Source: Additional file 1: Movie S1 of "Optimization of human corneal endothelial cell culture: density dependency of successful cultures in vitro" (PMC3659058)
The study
The authors isolate primary corneal endothelial cells from pairs of human donor corneas, expand them in culture, reseed them at four densities (2,500 to 20,000 cells per cm²), and compare proliferation, cell size and cell shape.

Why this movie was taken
To watch the behaviour of freshly seeded cells from one donor (P2) at a high density (left panel) and a low density (right panel). The exact density of each panel is not stated. Cells were seeded on dishes coated with FNC (fibronectin, collagen, albumin) and filmed in a Biostation IM-Q incubator-microscope at 37°C and 5% CO2. Transmitted light, apparently phase contrast; no fluorescent marker. The caption says one image every 30 min for 24 h, but the small printed clocks run from 0 h to about 20 h, with about 81 rounds, so the true interval is unsure. The two panels' clocks may differ slightly at the end. Objective (10× or 20×) not stated for this movie; the printed scale label is hard to read.

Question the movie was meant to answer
How do the cells behave during roughly the first day after seeding, and does this differ between high and low seeding density?

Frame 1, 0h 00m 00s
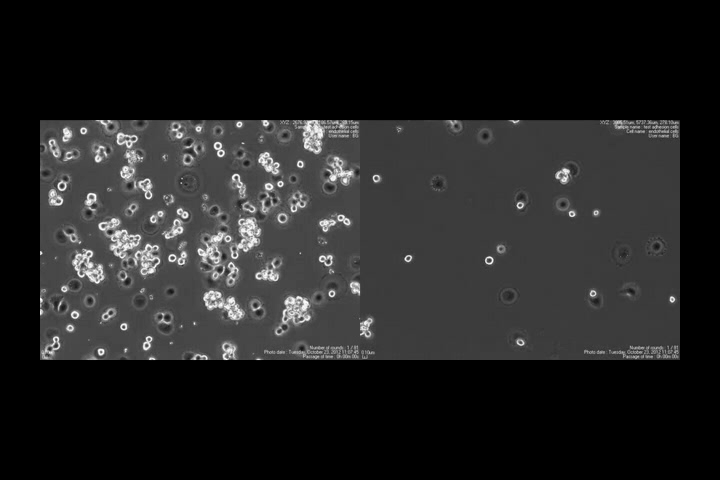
Human corneal endothelial cells normally form a single hexagonal sheet on Descemet's membrane at the back of the cornea. Their leaky junctions let fluid into the stroma, and Na⁺/K⁺-ATPase-driven ion transport draws it back out, keeping the cornea clear. In the eye they barely divide, held in G1 largely by contact with neighbours, so the sheet closes losses by spreading and migrating. Here that sheet has been taken apart into cells that must rebuild adhesion from scratch, probably through integrins binding the fibronectin and collagen of the FNC coat. The movie asks how they do this with many neighbours or few.

The cells are caught between suspension and attachment. Many are still rounded, thick enough to shine in phase contrast, while others have begun to flatten into darker bodies with thin skirts of lamella; one in the crowded culture is already a broad, granular disc. Attachment therefore probably began before the clock started. In the dense culture, many cells sit in grape-like clumps, either incompletely dissociated or re-aggregated, whereas the sparse cells are mostly solitary. Small, grainy bodies between cells are probably dead or damaged. A single frame cannot show which rounded cells are viable.

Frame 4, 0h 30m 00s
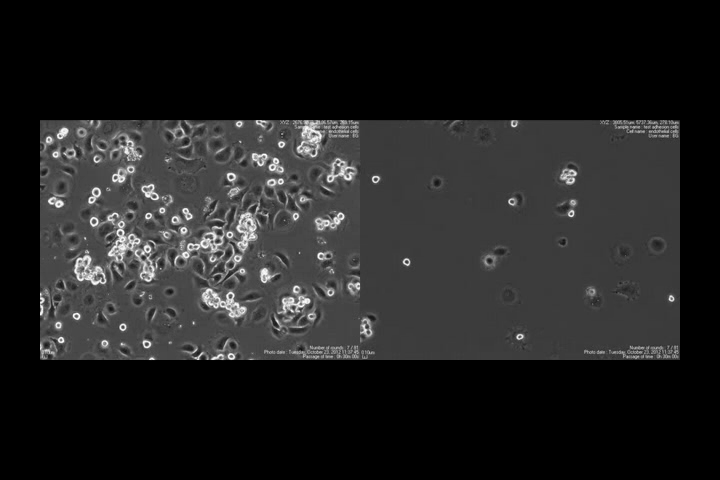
The cells of the dense culture have moved quickly from attaching to spreading. Many that were rounded or small discs are now dark, angular or crescent-shaped, with thin lamellae, and one near the large granular disc has a broad, ragged margin. Losing height dims their phase halo. Integrin adhesions and Rac/Arp2/3-driven actin protrusion probably drive this, as in other spreading cells.

Flat cells now fringe the clumps, some of which have shrunk or loosened, on ground that was nearly empty. They most likely crawled out of the clumps or settled from the medium; division is far too slow to supply them within half an hour. Cells still bright probably sit on others without reaching the coat, or are not viable.

The sparse cells respond unevenly: one bright sphere has gained a skirt and another cell a ragged lamella, but several remain round and some have lost their skirts. Neighbours may help, but clump size, viability and focus could also differ.

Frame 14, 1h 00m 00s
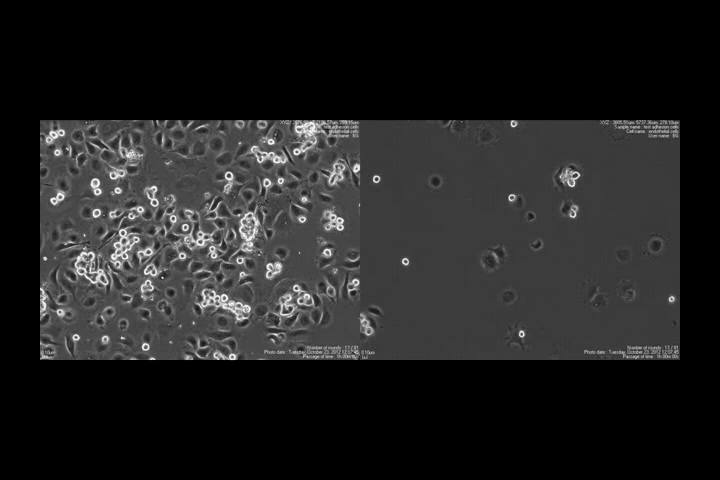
The dense culture is turning from separate spreading cells into a loose mosaic. Wedge- and triangle-shaped cells now lie edge to edge around the central clump, and others have drawn out into spindles. The large disc beside that clump has flattened to a faint sheet, so adhesion is still broadening. Shape is probably set by actin-driven crawling and, increasingly, by neighbours' edges; cadherin junctions may be starting, but phase contrast cannot show them. The central clump persists as a compact oval, so its cells are still holding on to each other, whether through firm cell-cell adhesion or because the inner ones cannot yet reach the coat.

The sparse cells are also spreading, so neighbours are not essential. One formerly bright cell has become thin and ragged, and a sphere that sat beside a flat cell near the far edge has been replaced by a second ragged, flat cell lying against the first, probably because it spread. The upper cluster has gained a lamellar fringe. Several isolated spheres remain round and in place, perhaps non-viable or weakly attached.

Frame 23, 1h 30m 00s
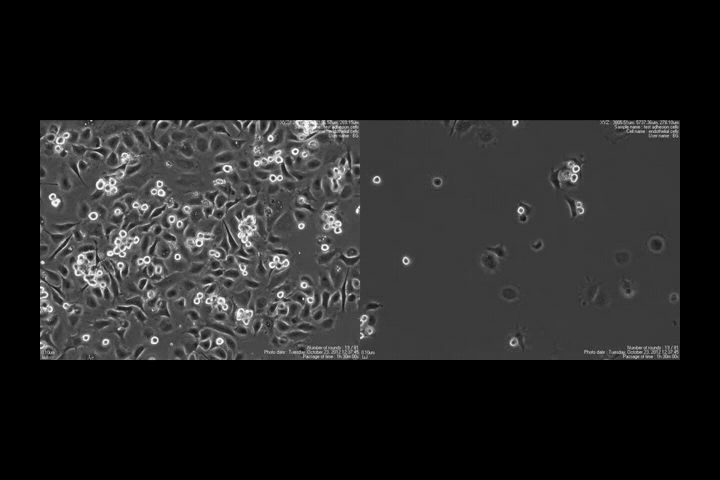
The dense culture is now remodelling as well as spreading, with its rounded cells being rearranged while flat cells move around and beneath them. The chain-like clump has broken into a pair, a small group and a compact cluster, and the central oval has loosened into an irregular mass with a short tail of rounded cells, so its cells do not hold each other tightly enough to resist. Crawling cells below probably carry and pull them, while remaining cell-cell adhesions gather the fragments. Flat cells have replaced much of the ring-shaped clump, and one near the central mass has stretched into a long spindle, suggesting strong traction.

The sparse cells are motile too: a rounded cell now lies against a small dark neighbour, and another has shifted with its lamella on one side. A small sphere near the far edge has lost its halo and begun to flatten. Two solitary spheres still have not spread.

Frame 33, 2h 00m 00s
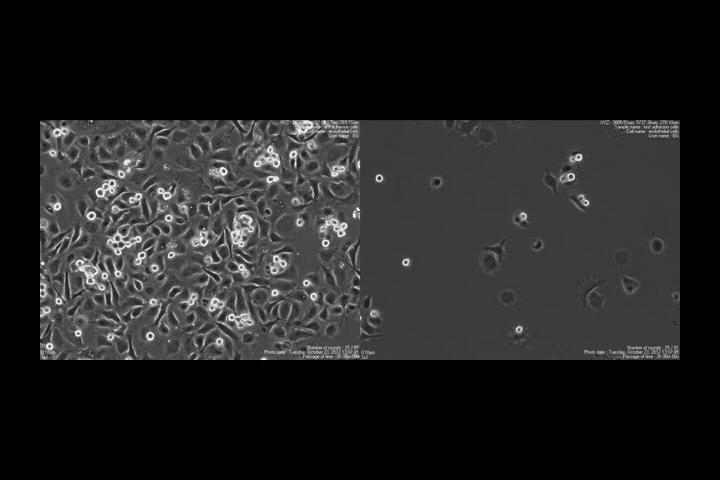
The cells are breaking their early symmetry, with spread discs becoming polarised, crawling cells. This is clearest in the sparse culture, where few neighbours can shape them. A skirted round cell has become a triangle, and its ragged neighbour now has a curved body with fine radiating processes, either filopodia or retraction fibres. The wedge beside the large disc has grown pointed arms. The upper cluster has separated into an angular flat cell and two pairs of round cells. Traction from crawling probably overcame weak cell-cell contacts, though passive detachment is possible. Polarity is uneven: some discs remain circular, and two bright spheres still have not spread.

In the dense culture, flat cells have moved into the lower open corner, while spindles still mix with rounder cells and no regular mosaic has formed. The lower-left clump has lost bright cells, but the central mass has regathered into an oval, so clump remodelling runs both ways.

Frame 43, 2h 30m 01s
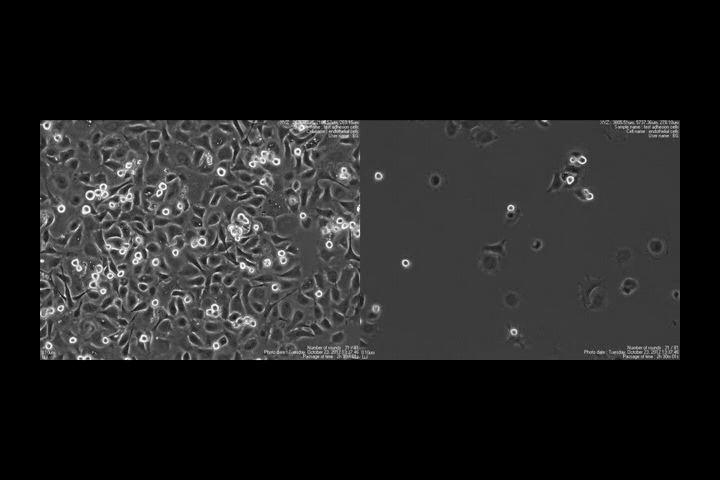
The flattening cells are gaining over the clumps in the dense culture. The grape-like cluster left of the centre has dispersed into a few scattered round cells, and broad, angular flat cells sharing long edges now lie where it was. The lower-left clump has also split, and the central mass has shrunk. Some clump members probably reached the coat and spread, while others were carried off by crawling cells; the half-hour gap prevents tracing each cell. The shared edges suggest neighbours increasingly limit each cell's shape, though many round cells still sit apart or on top.

The sparse cells make and lose shape and contact more freely. The spindle beside the upper cluster has drawn against it, forming a small flat island, whereas the triangular cell has become rounder and thicker, so early polarity is reversible. Two solitary spheres remain unspread.

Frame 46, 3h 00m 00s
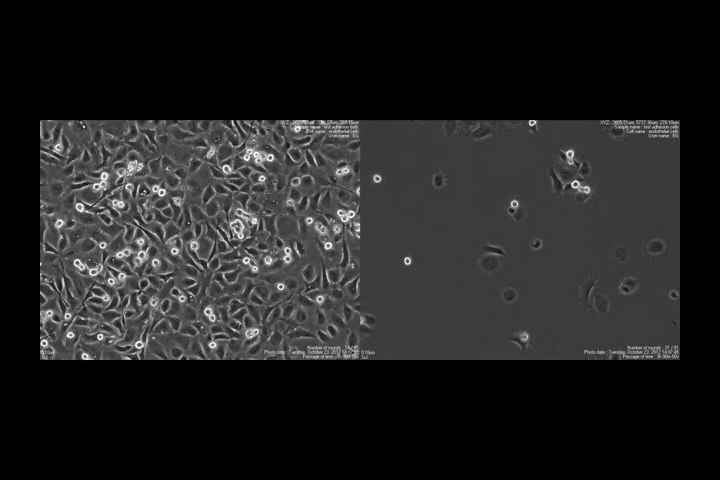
The dense culture is settling into a crowded, still-moving sheet in which crawling and packing now compete. To the left of the central mass, several neighbours have flattened into angular plates with common borders, which fits mutual confinement and perhaps early junctions. Between them, other cells have drawn into long, very thin spindles, some lying side by side, so they are probably pulling on anchored tails while squeezing through shrinking gaps. Spindles may also be a fibroblast-like state acquired during expansion, which shape alone cannot settle. Round cells persist but have been reshuffled: one four-cell group has regrouped as three with another apart, probably carried by the moving cells beneath.

In the sparse culture, the upper island has loosened again, so these contacts are still weak. The triangular cell above the disc has narrowed into a bar along its edge, and the skirted round cell at the bottom has regrown pointed arms, supporting reversible polarity. Several discs stay circular, and two solitary spheres remain unspread.

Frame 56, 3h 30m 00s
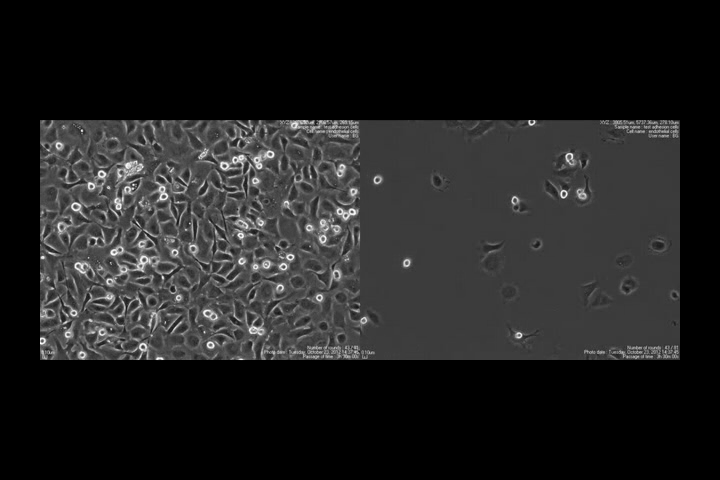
The dense culture is consolidating its sheet, as flat cells organise locally and gain ground beneath the remaining round cells. The central mass has collapsed to a small elongated remnant with a few separate round cells, and angular flat cells now crowd around it. Some members may have spread and others been carried off, but the half-hour gap hides which. Above and left of it, narrow cells lie side by side in short parallel stacks, probably because crawling neighbours align along shared edges. The nearby large, faint disc keeps its outline, so a well-anchored cell can resist this reshuffling. Many round cells remain, probably perched on the sheet or non-viable.

The sparse cells polarise without such confinement: the cell with radiating processes and its disc-like neighbour are both now triangular, the bottom cell has extended opposing arms, and one cell in the upper group has grown a long process. Polarity still fluctuates, as the bar above the disc has re-formed concave arms and a disc at the far side has thickened. The two solitary spheres remain unspread.

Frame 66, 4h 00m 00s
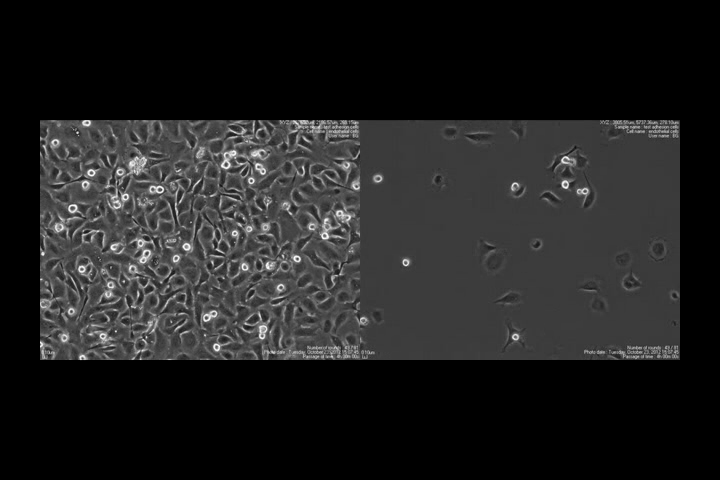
The dense culture has little free coat left, so its cells now advance mainly by exchanging positions and wedging into gaps. Left of centre, crossing spindles have shortened and a broad, smooth area now lies beside angular cells, probably a very flat sheet too thin to show its borders. The large pale cell above it stays put while round cells around it shift and regroup, and a nearby upright pair now lies sideways, supporting passive transport on a moving sheet. The parallel stacks near the upper clump have largely broken up, so that alignment was transient. On the far side, a flat cell that had rounded up half an hour before, with its dark content drawn out in two parts, has given way to two small dark cells touching each other; it may have divided.

In the sparse culture, a disc above the bottom cell has polarised into a pointed wedge. Two adjoining triangular cells have separated, one narrowing and the other becoming compact. This could be contact-induced repulsion or simply weak adhesion. The bottom cell has redirected its arms, while a cell near the far edge has rounded into a disc, so shape remains reversible. The two solitary spheres have still not spread; they may be non-viable or very slow to attach.

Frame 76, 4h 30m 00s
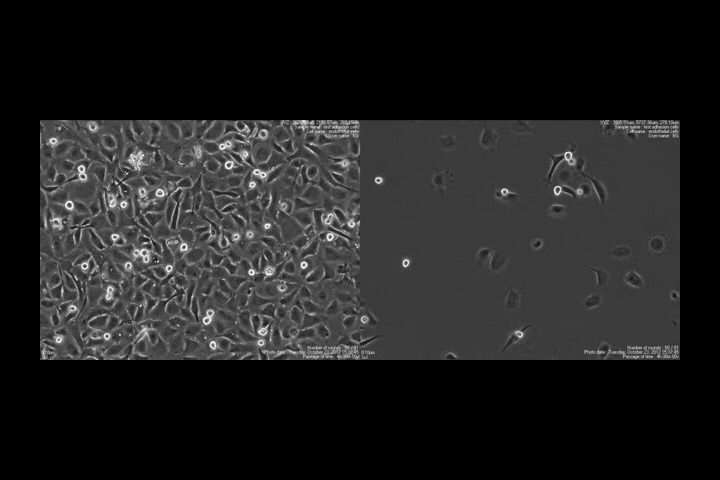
The cells are cycling between spreading, polarising and relaxing rather than advancing steadily to one shape. In the sparse culture, the wedge above the bottom cell has relaxed to a pale disc, and the triangle beside the large disc has become rounded. Meanwhile, the small cell with radiating processes has flattened into a ragged-edged disc, and the many-armed bottom cell has become a two-ended spindle. Competing Rac-driven protrusions and Rho-driven contraction could produce such switching. The bottom cell's bright body now lies off-centre; it may be a second, rounded cell perched on a flat one. The upper group now surrounds a faint, flat cell, while the two solitary spheres remain unspread.

In the dense culture, a broad, pale polygonal cell keeps its place while its neighbours change, again suggesting firm anchorage. The radiating spindles above it have rearranged, and the bright cluster beyond it has partly dispersed. Crowding therefore constrains cells without stopping movement.

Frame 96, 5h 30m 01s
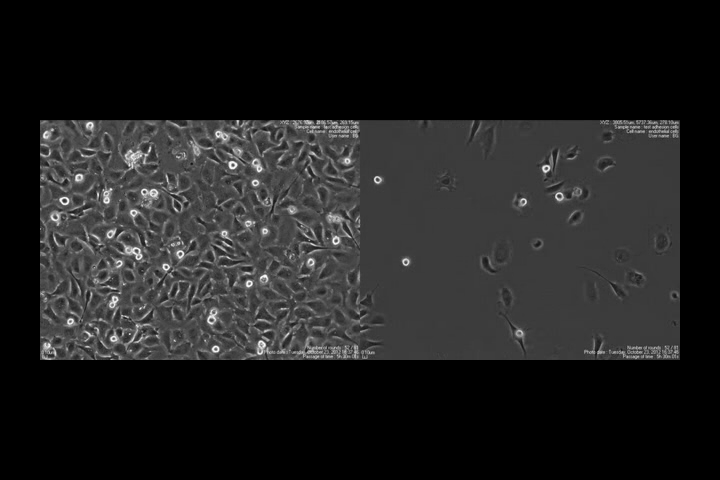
The cells are crawling farther and stretching, and early contacts remain easy to break. In the sparse culture, the small concave cell beside the granular disc first spread into a broad triangle, then narrowed with one very long process. This is probably a tail still anchored after the body moved, although it could be exploratory. The bottom cell passed from spindle to star and back, its bright body staying near the junction of its arms. The upper group has dispersed into separate compact cells and spindles, so traction still outweighs cohesion. A bright sphere and its dark partner moved together, supporting passive carriage; the two solitary spheres remain unspread.

In the dense culture, flat cells around a three-sphere cluster changed shape and partners, while the cluster kept its arrangement, suggesting adhesion between spheres. Below the middle of the sheet, a bright body with two dark centres in one halo appeared at 5 h where flat cells had lain, and half an hour later two flat cells lay side by side there. This fits a cell rounding to divide, although a loose pair of spheres drifting through would look similar. Images are half an hour apart, so neither this nor the shape switching can be followed between them.

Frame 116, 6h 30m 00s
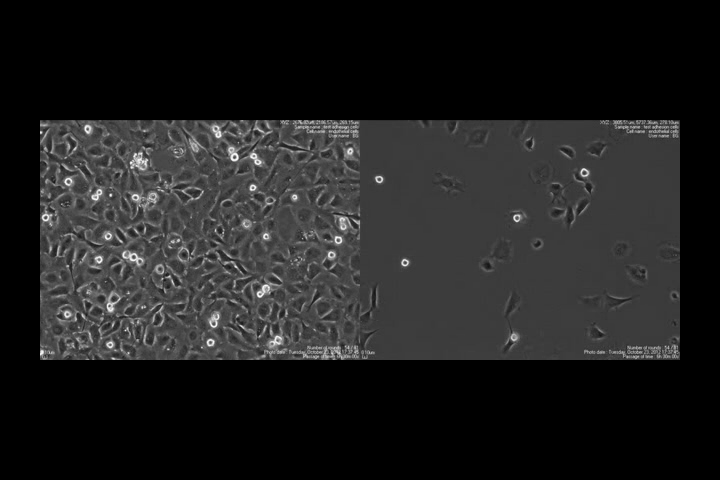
The sparse cells are finding one another as well as separating. The dispersed upper group has re-formed as a loose chain around a many-armed cell, with several spindles end to end, so cohesion and traction stay closely balanced. The long-tailed cell lost its tail within half an hour, put out a process on the opposite side, then became a two-ended cell whose arm approaches a pale neighbour. Such a reversal probably means rear contraction plus a new front, but half-hour sampling cannot tell tail from probe. The oval cell above the bottom one spread into a star, then stretched a thin process to the bright-bodied cell. The two solitary spheres remain unspread.

In the dense culture, the radiating spindles have largely given way to broad, pale cells, while narrow cells elsewhere stack side by side, so alignment is again local. The three-sphere cluster has straightened into a row without separating: its adhesion holds, but its arrangement is not fixed as I implied.

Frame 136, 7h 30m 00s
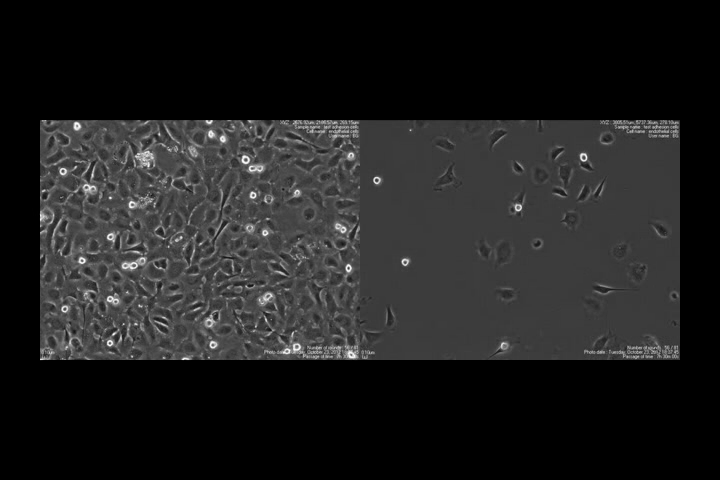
The sparse cells keep polarising, contracting and changing partners, with no lasting island. The loose chain around the many-armed cell came apart within half an hour into compact cells and short spindles, so that cohesion was brief. The two-ended cell beside its pale neighbour spread into a three-armed star, then pulled in to a compact body with one long process, probably as losing arms detached. The ragged disc in the open area became concave, then sharply three-pointed, a slower polarisation. The link to the bright-bodied cell broke, and its star-shaped partner relaxed to a pale disc. The two solitary spheres remain unspread.

In the dense culture, one stack of narrow cells held for half an hour, then largely gave way to wedges at differing angles, again showing transient alignment. The three-sphere row swung round without separating, as if carried by the sheet. A nearby ring-shaped granular body broke into a flat patch of grains, probably a dying cell or debris being scattered. The broad, smooth cell beside the bright cluster stayed in place, consistent with firm anchorage.

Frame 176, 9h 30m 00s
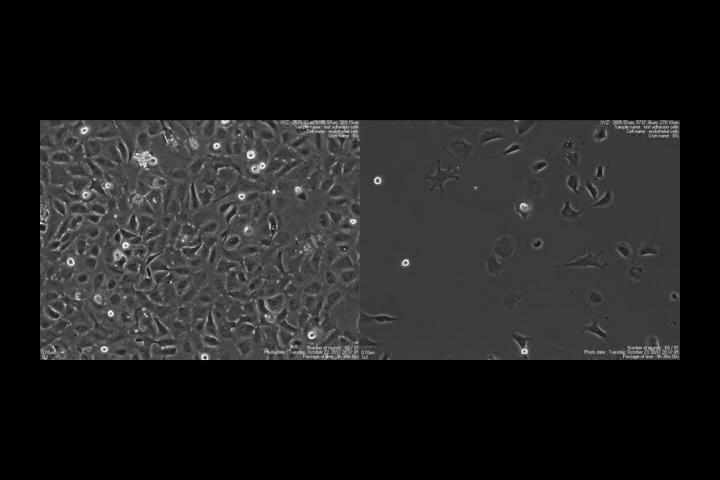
The dense culture is becoming a more continuous, mobile sheet as its loose round cells dwindle. Bright spheres have fallen to roughly half in two hours, and many long spindles have given way to broad oval or polygonal cells. The three-sphere row first bent, then came apart as its members changed. One sphere lost its halo and gained a dark, flat margin, while a dark, beaded body appeared in another's place and flattened to a grainy patch within half an hour. Spreading, with blebs, fits both, since blebs also occur in spreading cells (PMC6391022), but the beaded one may have died. On the left, a flat cell rounded up, became a bright body with two dark centres, then gave way within half an hour to two narrow cells side by side: a good candidate for division.

The sparse cells still cycle without building an island. The long-process cell first became compact, then elongated again with several processes, while the three-armed star narrowed to a bar, retracted, and spread into many arms. At the bottom, the bright body passed from one end of the flat cell to the other, supporting a separate, weakly held rider. The upper group's rider lost its halo and became a dark, speckled body lying against its carrier, probably flattening onto the coat; the two solitary spheres remain unspread.

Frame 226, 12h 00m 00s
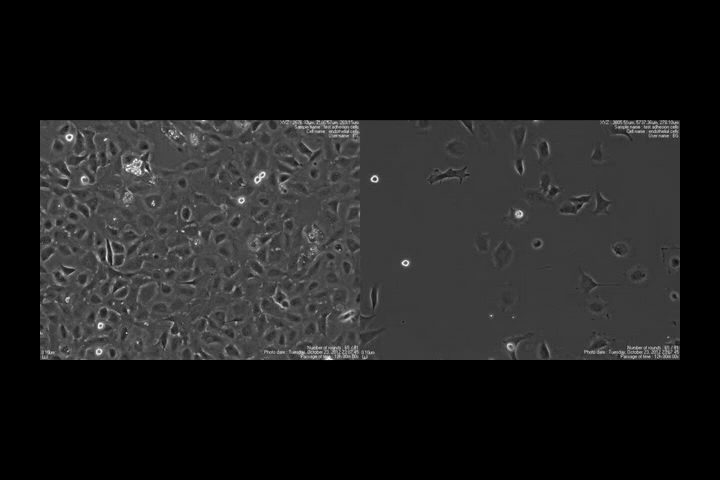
The dense culture's cells are broadening and fitting together into a quieter, still incomplete sheet. Long spindles are scarcer, and more cells are pale, oval or polygonal with faint borders, probably as lateral confinement and new junctions dampen crawling, though phase contrast cannot show junctions. One bright sphere in the sheet dimmed over two hours into a broad granular disc, favouring late spreading over loss for some spheres, although disintegration is possible. Nearby, a cell darkened, rounded up and shrank to a small remnant without leaving two daughters, so death or detachment is likelier than division. Local stacks still form, as in a new tight group of sharply bordered cells on the left side.

The sparse cells keep switching shape, with small, brief groups re-forming. The long-process cell pulled in and left a thin strand behind, then extended on the opposite side, so that process was probably an anchored tail that broke. The many-armed cell alternated between star and bar with little net travel. The two solitary spheres remain unspread.

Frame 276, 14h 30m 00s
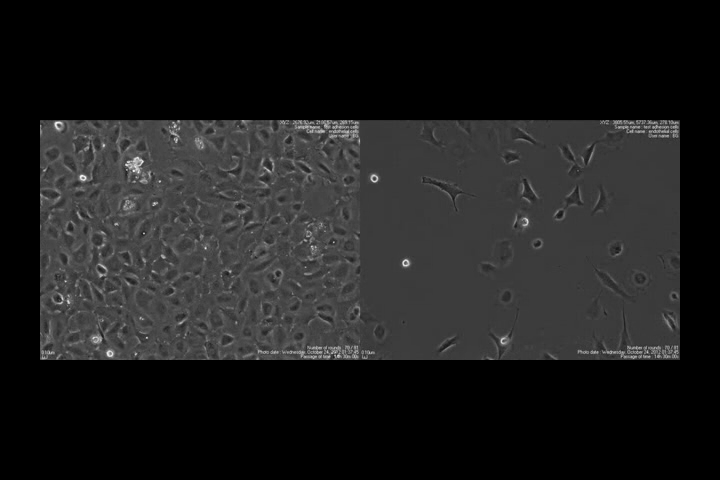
The dense culture is settling into a flatter sheet while its last perched cells join it. The bright pair swung round, and half an hour later two sharply bordered flat cells lay where it had been, so the pair probably spread, although detachment and replacement by neighbours cannot be excluded. The nearby single sphere stayed put, dimmed into a thicker-edged disc and lost its halo, which also fits late spreading. The earlier granular disc broke into dark beads and partly regathered, leaving open whether it is spreading or dying. The sharply bordered stack on the left broke up, and more cells are now pale and oval, probably because confinement restrains their protrusions. Granular patches loosened into scattered grains, suggesting debris dispersed by moving neighbours. Briefly, two narrow cells lay parallel; without a preceding rounded cell, alignment is likelier than division.

The sparse cells still crawl and regroup, but some hold polarity longer. The cell that broke its strand became a spindle and stayed elongated for about 1.5 h. The many-armed cell contracted, then stretched into a long, forked body. The upper group joined into a chain, then separated into triangles, so contacts remain temporary. The two solitary spheres remain unspread.

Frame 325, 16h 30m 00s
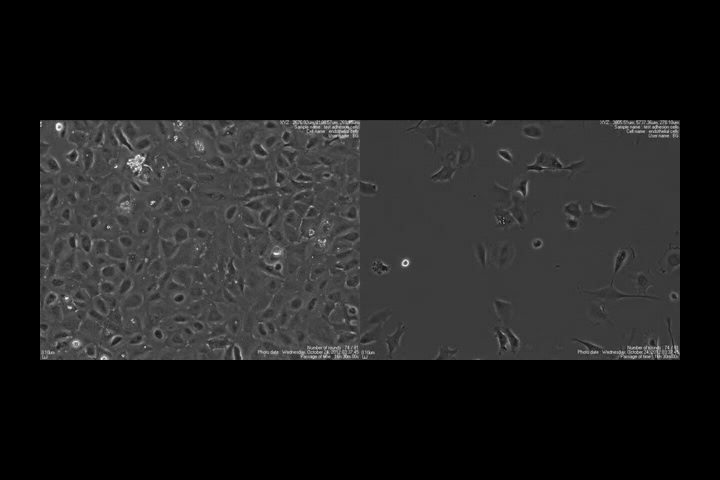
The sparse cells show that spheres can spread very late. The upper solitary sphere gained a dark, ragged skirt by 15 h, flattened in place by 15.5 h, then became a pointed cell that reached the field edge, so it was viable all along; the other remains unspread. At the bottom, the flat cell's rider was replaced within half an hour by a second flat cell lying along the first, and the two then separated, so the rider probably spread too. In the upper group, a bright sphere lost its halo and became a low, beaded body that stayed in place. Near the unspread sphere, a cell that had entered from the field edge balled up, then turned into a cluster of dark beads. Such blebs fit apoptosis but also occur in spreading cells (PMC6391022), so their meaning is open. The forked cell kept reshaping as it travelled.

The dense sheet is packing further, with more polygonal cells sharing crisp borders, probably under mutual confinement, yet it still turns over. A bright, rounded cell with paired dark spots appeared by the broad, smooth cell and was gone within half an hour; mitosis is possible, but no daughters are traceable. Lower down, a granular disc became a bright, raised body, perhaps a dying cell leaving the sheet.

